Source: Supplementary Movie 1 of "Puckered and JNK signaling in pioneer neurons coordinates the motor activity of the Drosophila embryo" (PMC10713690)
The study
The authors change the activity of the JNK pathway in small sets of early-born neurons of Drosophila embryos, and examine nerve cord structure, neuron properties and the muscle movements made before hatching.

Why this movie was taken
It is part of the basic description of movement in embryos without JNK manipulation. A stage 17 embryo carries two GFP protein traps, G203 and ZCL2144, which label muscle Z-lines (white). Live confocal images show a single plane through the middle of the embryo, so body wall muscles are seen along both sides. Anterior is to the left. There are six panels, A to F; what distinguishes them is not stated in the text available, and the letters may not match the paper's lettered stages. Red arrows, added by the authors, mark contracting muscle units. The methods give 200 ms per frame for such recordings; no clock is printed and playback sampling is not stated. Scale bar 50 µm.

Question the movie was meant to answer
What kinds of muscle movement does a late embryo make, and where in the body do they occur?

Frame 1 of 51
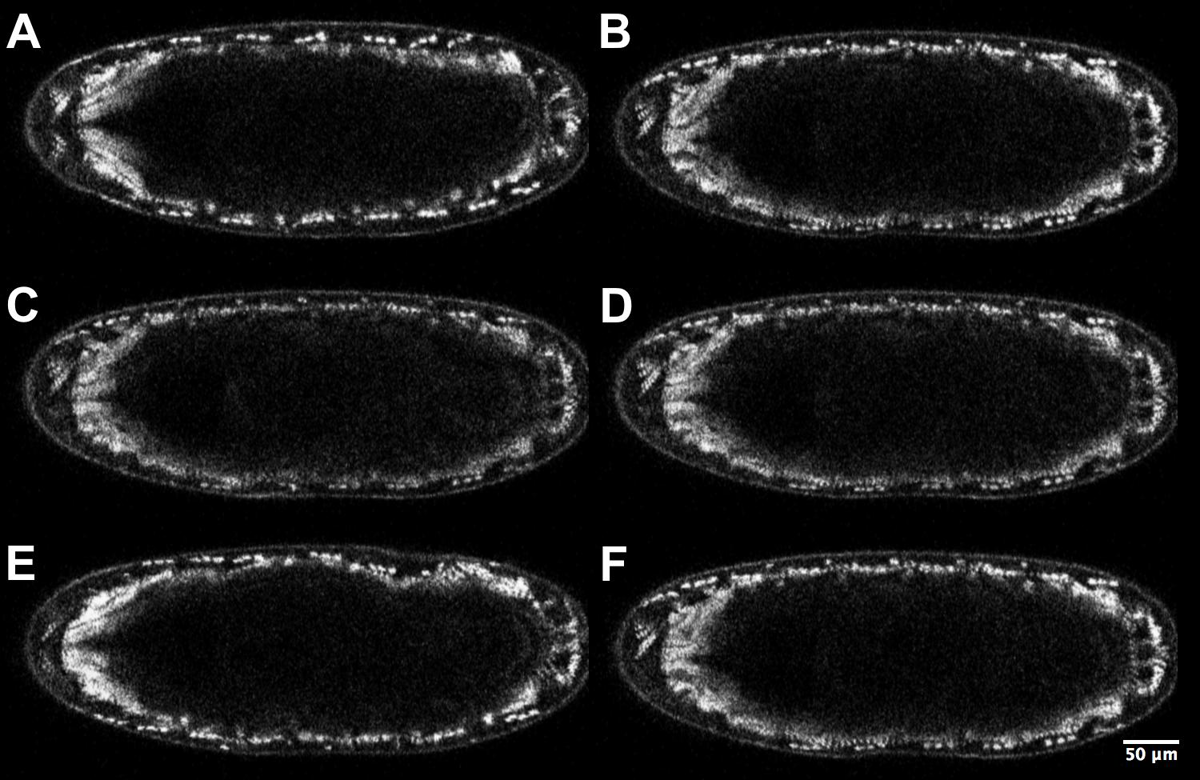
The body wall muscles of a late Drosophila embryo form a segmentally repeated sheet under the epidermis. Each fibre is driven by motor neurons in the ventral nerve cord. Z-lines anchor the thin filaments at sarcomere borders, so when a fibre shortens, its GFP-marked Z-lines should draw together and the wall should be pulled in or bunched. Other work shows that embryonic movement starts as uncoordinated, muscle-generated twitches and is later organised by central circuits into waves passing from segment to segment. This movie surveys that repertoire without JNK manipulation: which muscles contract, on one side or both, and in what order.

The muscles already have sarcomeres, since Z-lines appear as rows of beads grouped into repeating blocks along both sides, with densely striated muscle at the head and around the tail. The nerve cord and yolk carry no label and the gut is almost dark, so neural activity can only be inferred from movement. B, C, D and F match in the fine detail of their muscles, so they are probably clips of one embryo at different moments; A and E differ. In A to D and F the wall is smooth and the blocks fairly evenly spaced, which suggests little local shortening, though one frame cannot exclude tension. In E, one wall dips inward in the posterior half beside bunched striated muscle, probably a one-sided contraction already under way. No arrow marks a contracting unit yet.

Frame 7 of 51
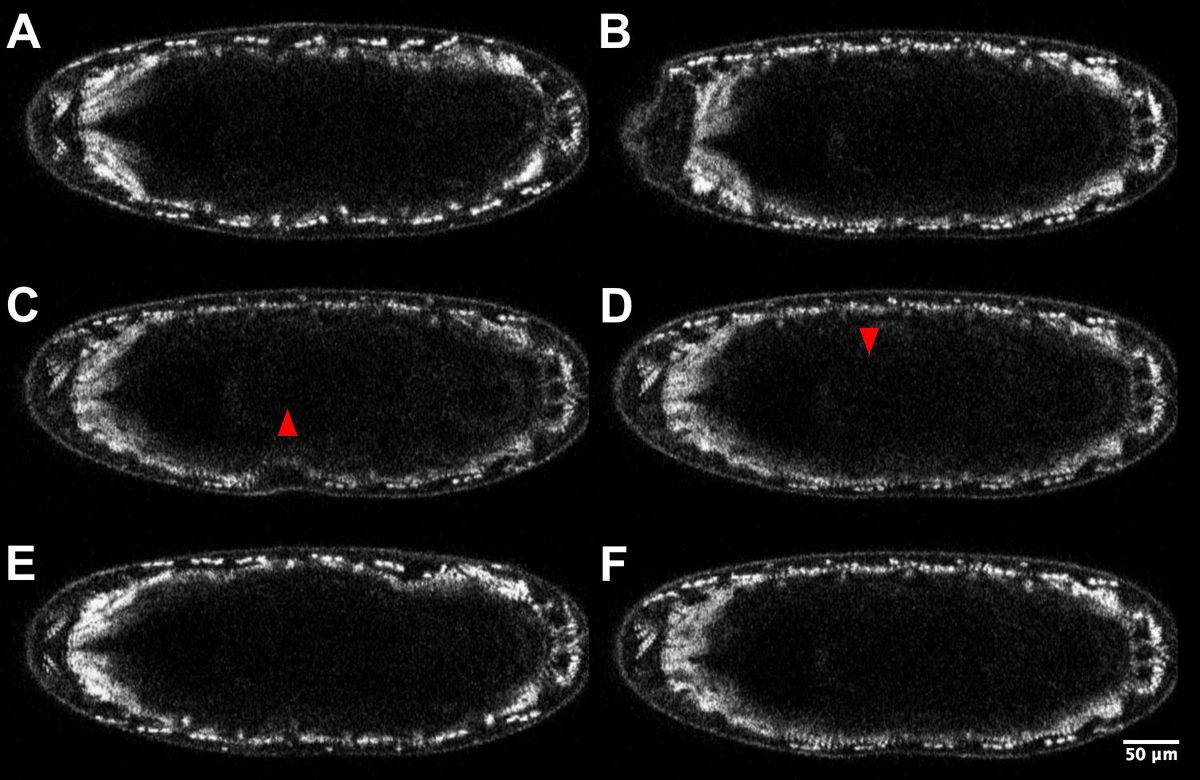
Separate muscle groups are now contracting in different ways. In C, a small unit on one flank near mid-body contracts from about frame 2: by frame 6 its muscle layer bows inward off the wall and draws the outer wall in by about 5 µm, while its neighbours and the opposite flank stay almost still. One or a few motor units firing could produce this, but so could contraction arising in the muscle itself. D gains an arrow on the other flank, with no measurable deformation yet.

In B, the head pulls back on both sides. The dense anterior muscle moves about 20 µm toward the tail, strongly by the last frame, and the covering at the tip puckers. In that same frame the trunk muscle of both flanks starts to slide the other way, toward the head, by roughly 6-16 µm in the front half, while the rear half and tail hold their place. Head and anterior body wall muscles are therefore probably shortening together, drawing head and trunk toward each other.

E's outer wall has flattened although the muscle beneath stays bunched, consistent with a partly relaxing contraction. Posterior muscle in A bunches slightly on one flank; F is essentially quiet.

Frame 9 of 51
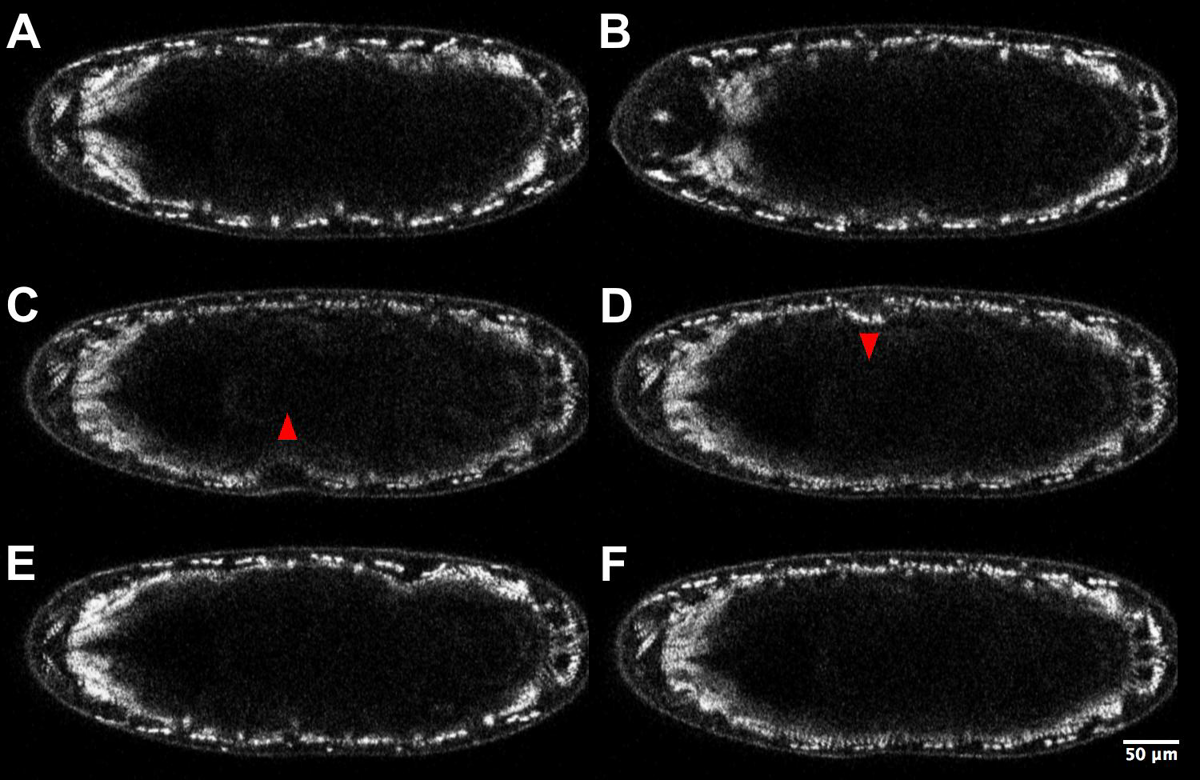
In B, shortening at the front now hauls the trunk toward the head. The dense head muscle retreats about another 20 µm on both sides while muscle along both flanks slides headward, first in the front half and by frame 9 past mid-body, some 20-30 µm in places. The pull thus spreads tailward, and the tail still holds its place. Anterior muscle probably shortens on both sides, though the segments behind may be dragged passively. The front blocks become short, bowed and separated. The puckered tip fills out and the front wall extends forward again, probably because fluid or soft tissue is displaced into it, and an unlabelled rounded area now appears in the head, perhaps partly because tissue moved through the focal plane.

In D, a single muscle unit on one flank is now clearly contracting. About one block of Z-lines brightens by nearly half, bunches and bows roughly 10 µm inward between frames 7 and 9. Its neighbours and the opposite flank barely move. The outer wall bulges slightly here rather than denting, so soft tissue probably crowds outward as the fibres thicken and pull away. In C the wall dent is slightly shallower but the muscle bows further in, with no spread. Both look like isolated contractions, though the trigger, neural or muscular, cannot be seen.

A, E and F change little; E's bunched posterior muscle persists, so its relaxation is at best incomplete.

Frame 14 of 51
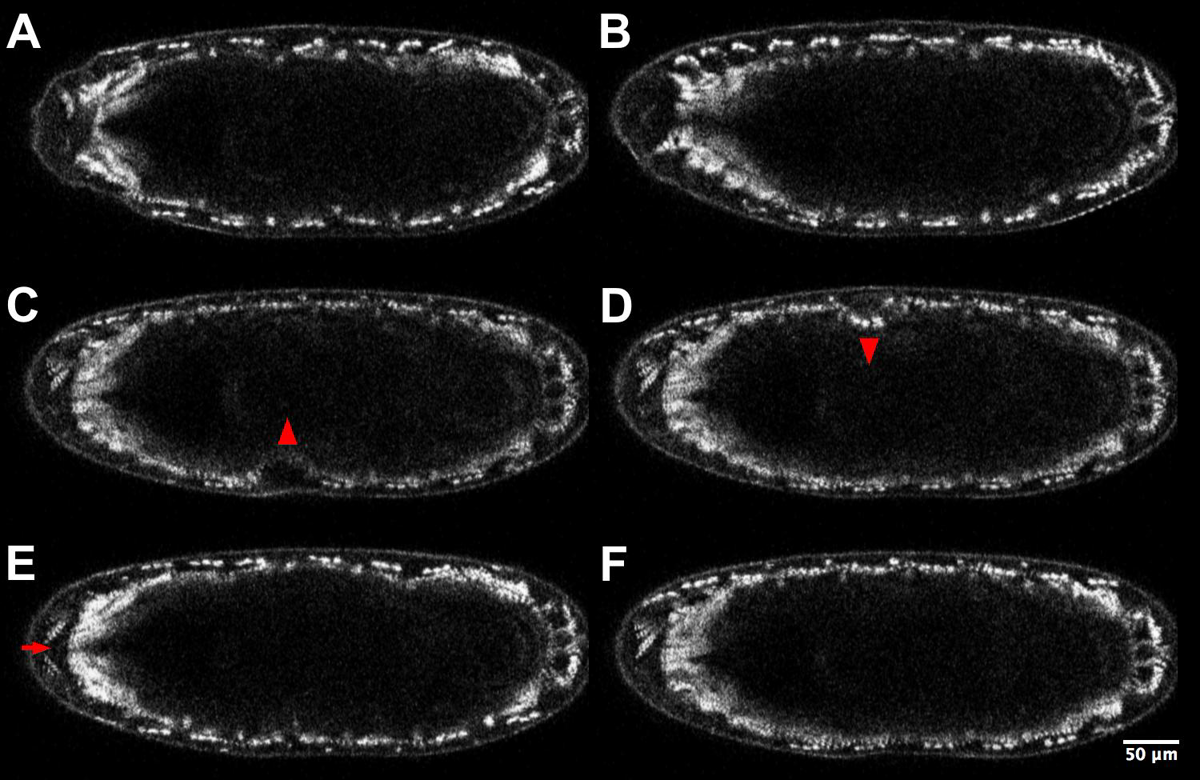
B's headward pull now reaches the rear: muscle near the tail slides headward by 5-8 µm per frame around frames 10-12, and by frame 14 mid-trunk muscle on both flanks has travelled some 30-50 µm. The shift therefore spread from front to back within about four frames, which fits shortening that starts in the anterior segments, although it does not show whether later segments contract themselves. The trunk blocks stand apart with wider gaps between them, and wall muscle on one anterior flank bunches. A compact muscle group, perhaps part of the feeding apparatus, appears at the tip, peaks at frame 11 and is gone by frame 13, probably by moving through the focal plane. The dense head muscle meanwhile returns forward, so the retraction itself is ending.

Head retraction now begins in another panel. In A the head stays still until frame 12, then the deep anterior muscle moves about 15 µm toward the tail on both sides by frame 14 and the wall narrows into shoulders behind the tip, while the front trunk muscle slides about 5 µm headward. Such near-symmetry suggests motor units on the left and right fire together, though their neurons are unlabelled.

The units in C and D stay shortened without recruiting neighbours, so these are held local contractions rather than very brief twitches. C's wall dent has shallowed over a still deeply bowed muscle. E's posterior bunching eases as an arrow marks its head, where movement is barely detectable. F remains quiet.

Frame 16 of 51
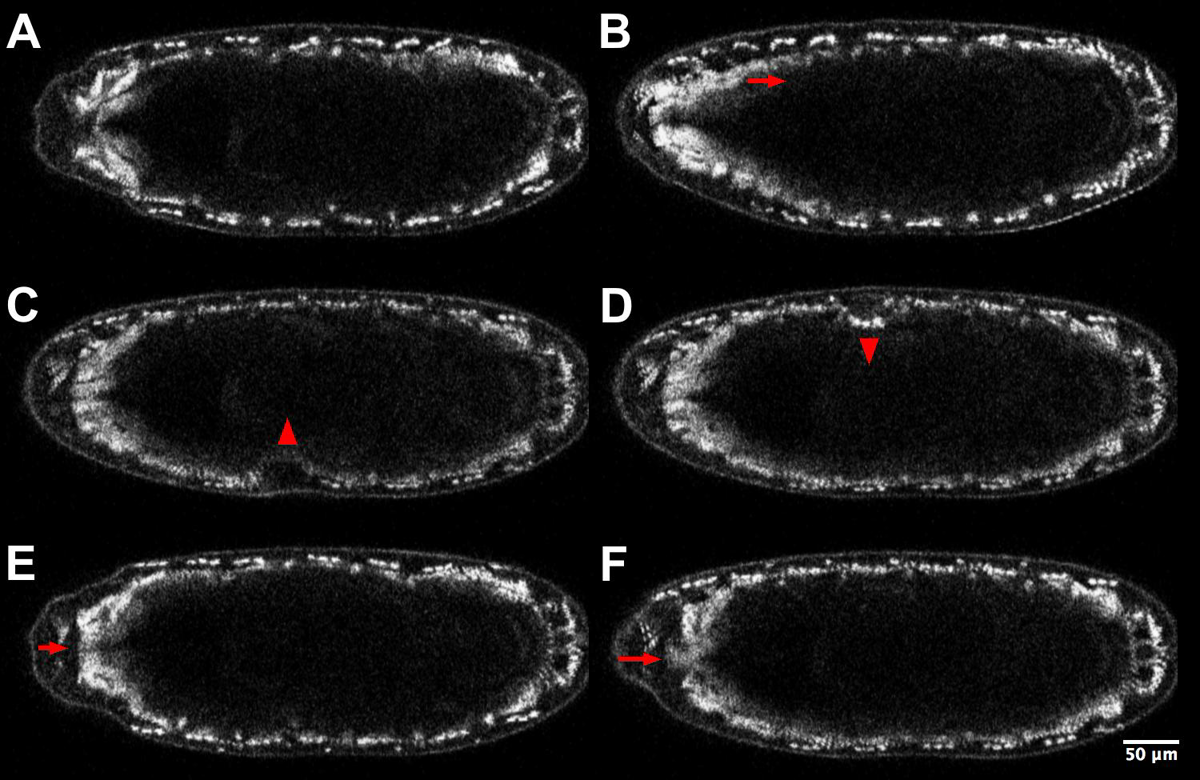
Head retraction now appears in two more panels, so it looks like a repeated motor pattern. In E, a slight backward shift at frame 15 becomes clear by frame 16: the deep anterior muscle sits about 10 µm closer to the tail and the wall narrows into shoulders, as in A. F follows abruptly between frames 15 and 16, its head muscle withdrawing about 15 µm while the wall pinches in, more deeply on one flank. Paired anterior muscles probably fire nearly together, perhaps unevenly in F. F's trunk muscle does not move at all, whereas A's front trunk has been drawn some 8 µm headward, so F's movement is probably confined to head or mouthpart muscles; larval mouth hooks have muscles and nerves of their own (PMC4529123). A holds its retraction.

B does the opposite. Its dense head muscle surges about 25 µm forward, mostly in the last frame, and the bunched blocks on the arrowed anterior flank lie flatter. Relaxing retractors, or fluid pushed forward by contraction elsewhere, could both drive this.

The units in C and D remain shortened without spreading.

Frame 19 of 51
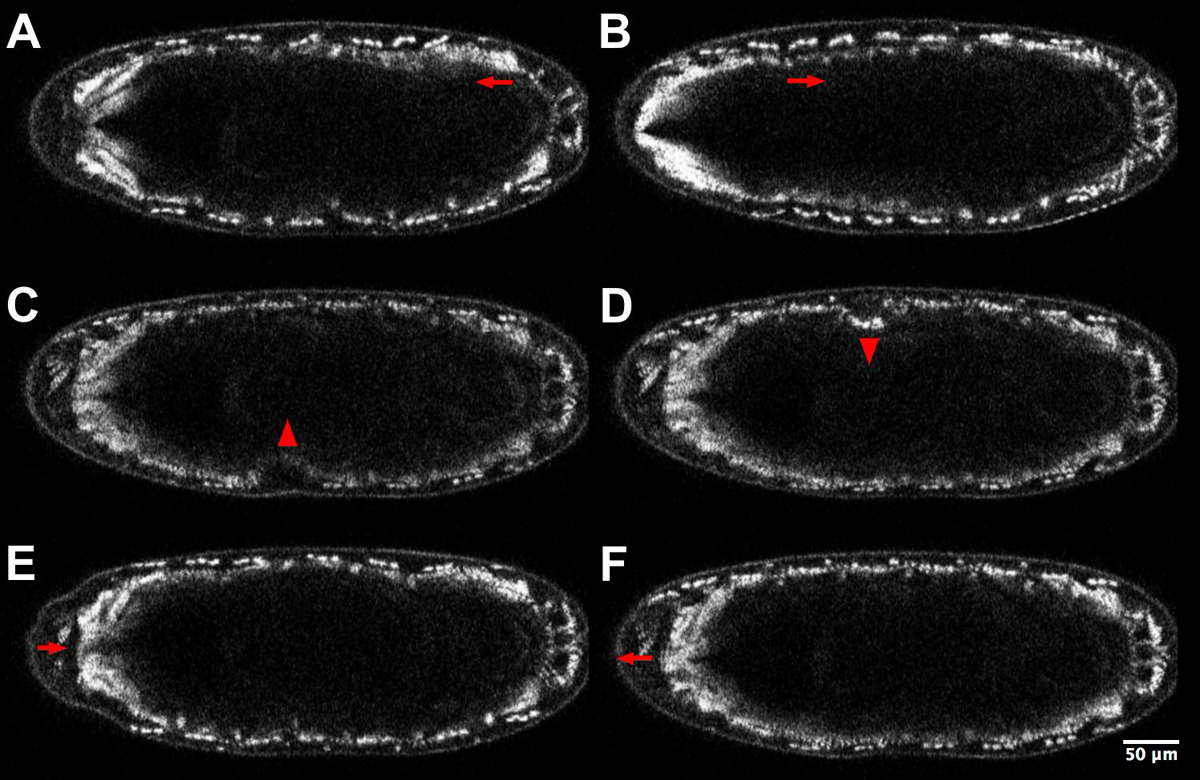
B now gives the first good evidence of a wave running from head to tail. On both flanks, muscle blocks in the front third move tailward by about 10-25 µm while those farther back hold still. Arched, tightly grouped blocks sit farther back on the arrowed flank than before, the front blocks lie flatter, and the arrow advances tailward. Central circuits probably excite successive segments on both sides, as in larval backward waves (PMC3616270), although stretch or tissue shift could contribute. The head muscle slides another 13 µm or so into the tip by frame 18, then stops, so the earlier forward surge probably belonged to this sequence.

F's retraction is brief: its head muscle returns forward and the pinched wall rounds out by frame 19, suggesting anterior muscles relax on both sides. In A, the wall also fills out but the deep muscle stays back, so the two are partly separable. An arrow now marks A's bunched posterior flank, with no clear spread yet. E holds its retraction. The local contractions in C and D persist without recruiting neighbours; C's muscle is still bowed as far inward as at any time so far.

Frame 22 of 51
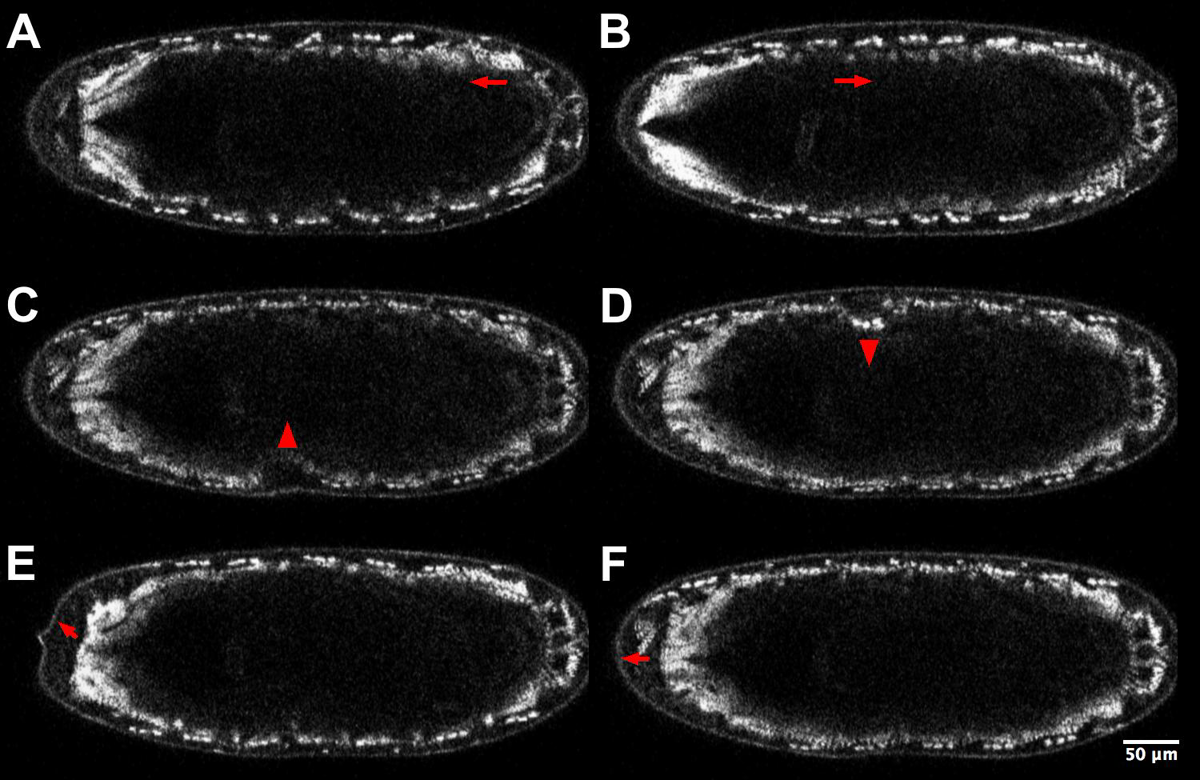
E switches from symmetric head retraction to a one-sided head movement. The pinched wall first rounds out on both sides at frame 20, as retraction partly relaxes. By frame 21 the deep anterior muscle on one flank gathers into a compact, bright clump, and the tip wall flattens and puckers to a small off-centre point, both held at frame 22. Left and right head muscles can therefore be driven unequally, probably tilting or turning the head toward the clumped flank, though rolling or a focal shift could exaggerate the asymmetry.

B's wave keeps travelling: the arched blocks lie farther tailward on both flanks, the arrow advances about 40 µm, and the blocks in front flatten. This orderly relaxation behind recruitment strengthens the case for central sequencing over passive shift. The head muscle stays at the tip.

In A, the rear segments begin to shorten. On the flank opposite the arrow, the last trunk blocks move about 15 µm toward the head and then stop, while the bunched muscle on the arrowed flank shifts only slightly. This is probably the start of a tail-to-head wave that leads on one side, though its spread is not yet shown. F's head stays relaxed, and the units in C and D remain shortened without spreading.

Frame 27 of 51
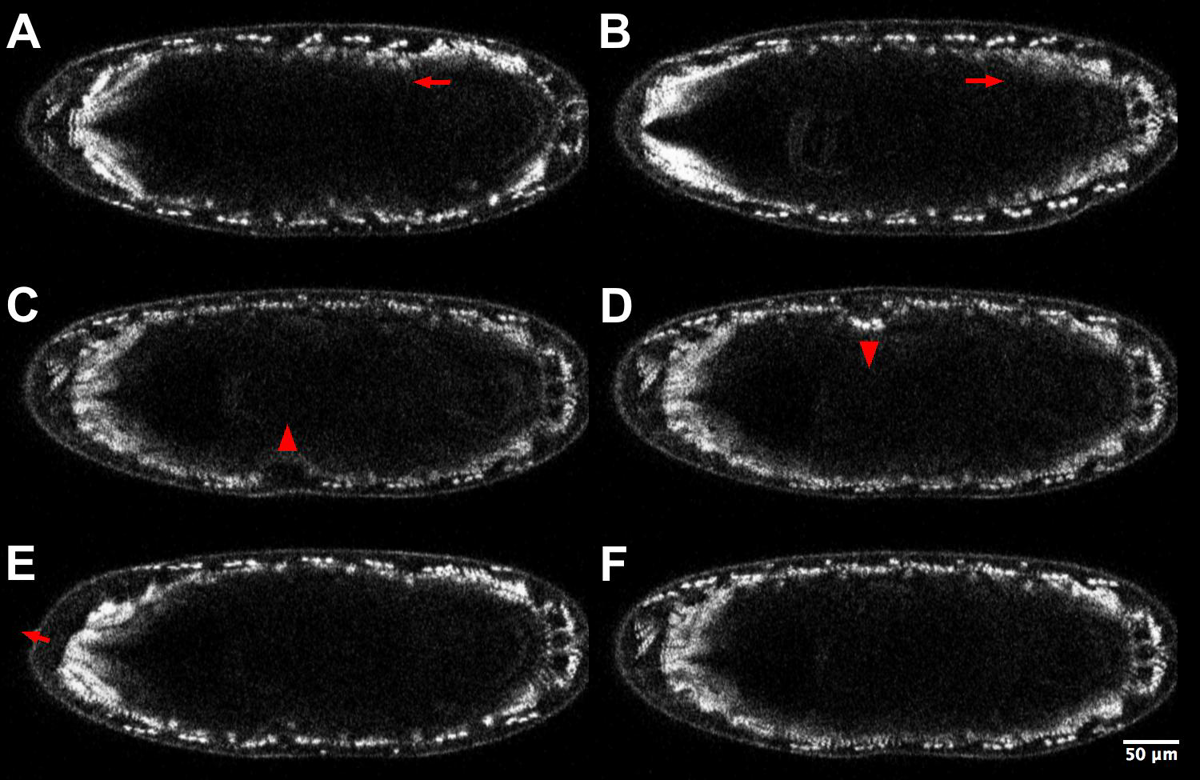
B's head-to-tail wave has reached the last segments. On both flanks the arched muscle blocks now lie near the tail, the wall beside them dents from frame 25, and the arrow advances about 120 µm while trunk blocks in front flatten. Each mid-trunk block is carried tailward by some 40 µm in this interval, close to a segment's length, and then stops, while the tail itself moves only a little. Successive motor units therefore probably shorten in turn, each pulling the segments in front of it rearward.

A's activity travels the opposite way. Arched posterior blocks appear progressively farther forward on the arrowed flank and the arrow moves about 50 µm headward. The opposite flank leads: blocks three quarters of the way back there slide about 25 µm headward, against about 8 µm on the arrowed flank. This is good evidence for a two-sided tail-to-head wave. A's deep head muscle meanwhile eases forward, about 8 µm, before the wave arrives; larvae likewise move head and tail together at the start of a forward wave (PMC4959844).

In E, the head muscle on the less clumped flank leads a forward swing of about 10 µm and the tip rounds out, probably as the turn unwinds.

C and D hold; F is quiet. Faint curved bands inside B are probably labelled visceral muscle around the gut.

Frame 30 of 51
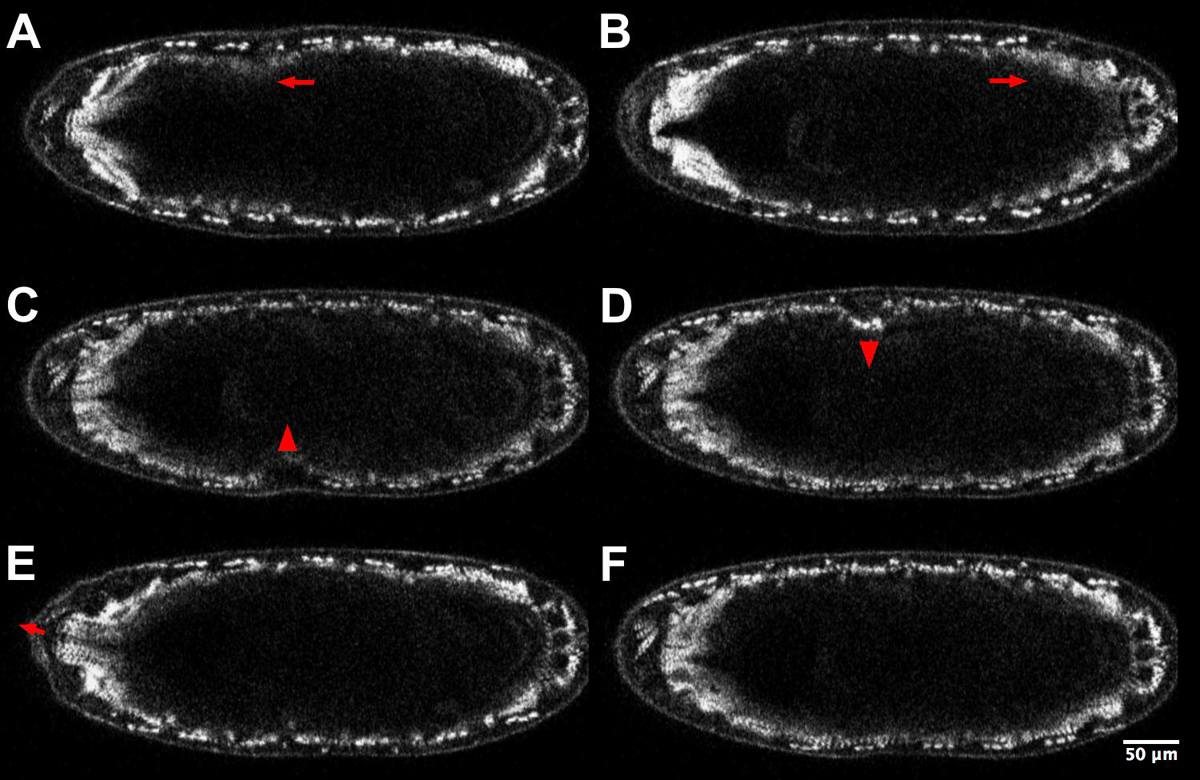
A now shows a convincing tail-to-head wave on both sides. The arched muscle blocks behind mid-body flatten on the arrowed flank while the muscle ahead shortens, and the wall dents there by frame 30. The band of headward-sliding muscle reaches about the same level on the two flanks within roughly a frame, and now advances some 40 µm per frame against 15-20 µm before, so the wave speeds up through the trunk. The authors' arrow moves about 120 µm headward. Central circuits probably excite successive segments from behind on left and right together, as in larval forward waves (PMC3616270), though stretch feedback could help.

In B, shortening lingers beside the tail as more trunk blocks relax. The head muscle eases back by just under 10 µm on both sides.

E's front head muscle swings about 20 µm toward the side its arrow indicates, and the tip narrows and puckers again by frame 29. This active, uneven turning weakens my reading of a simple unwinding.

C and D hold their local contractions; F stays quiet.

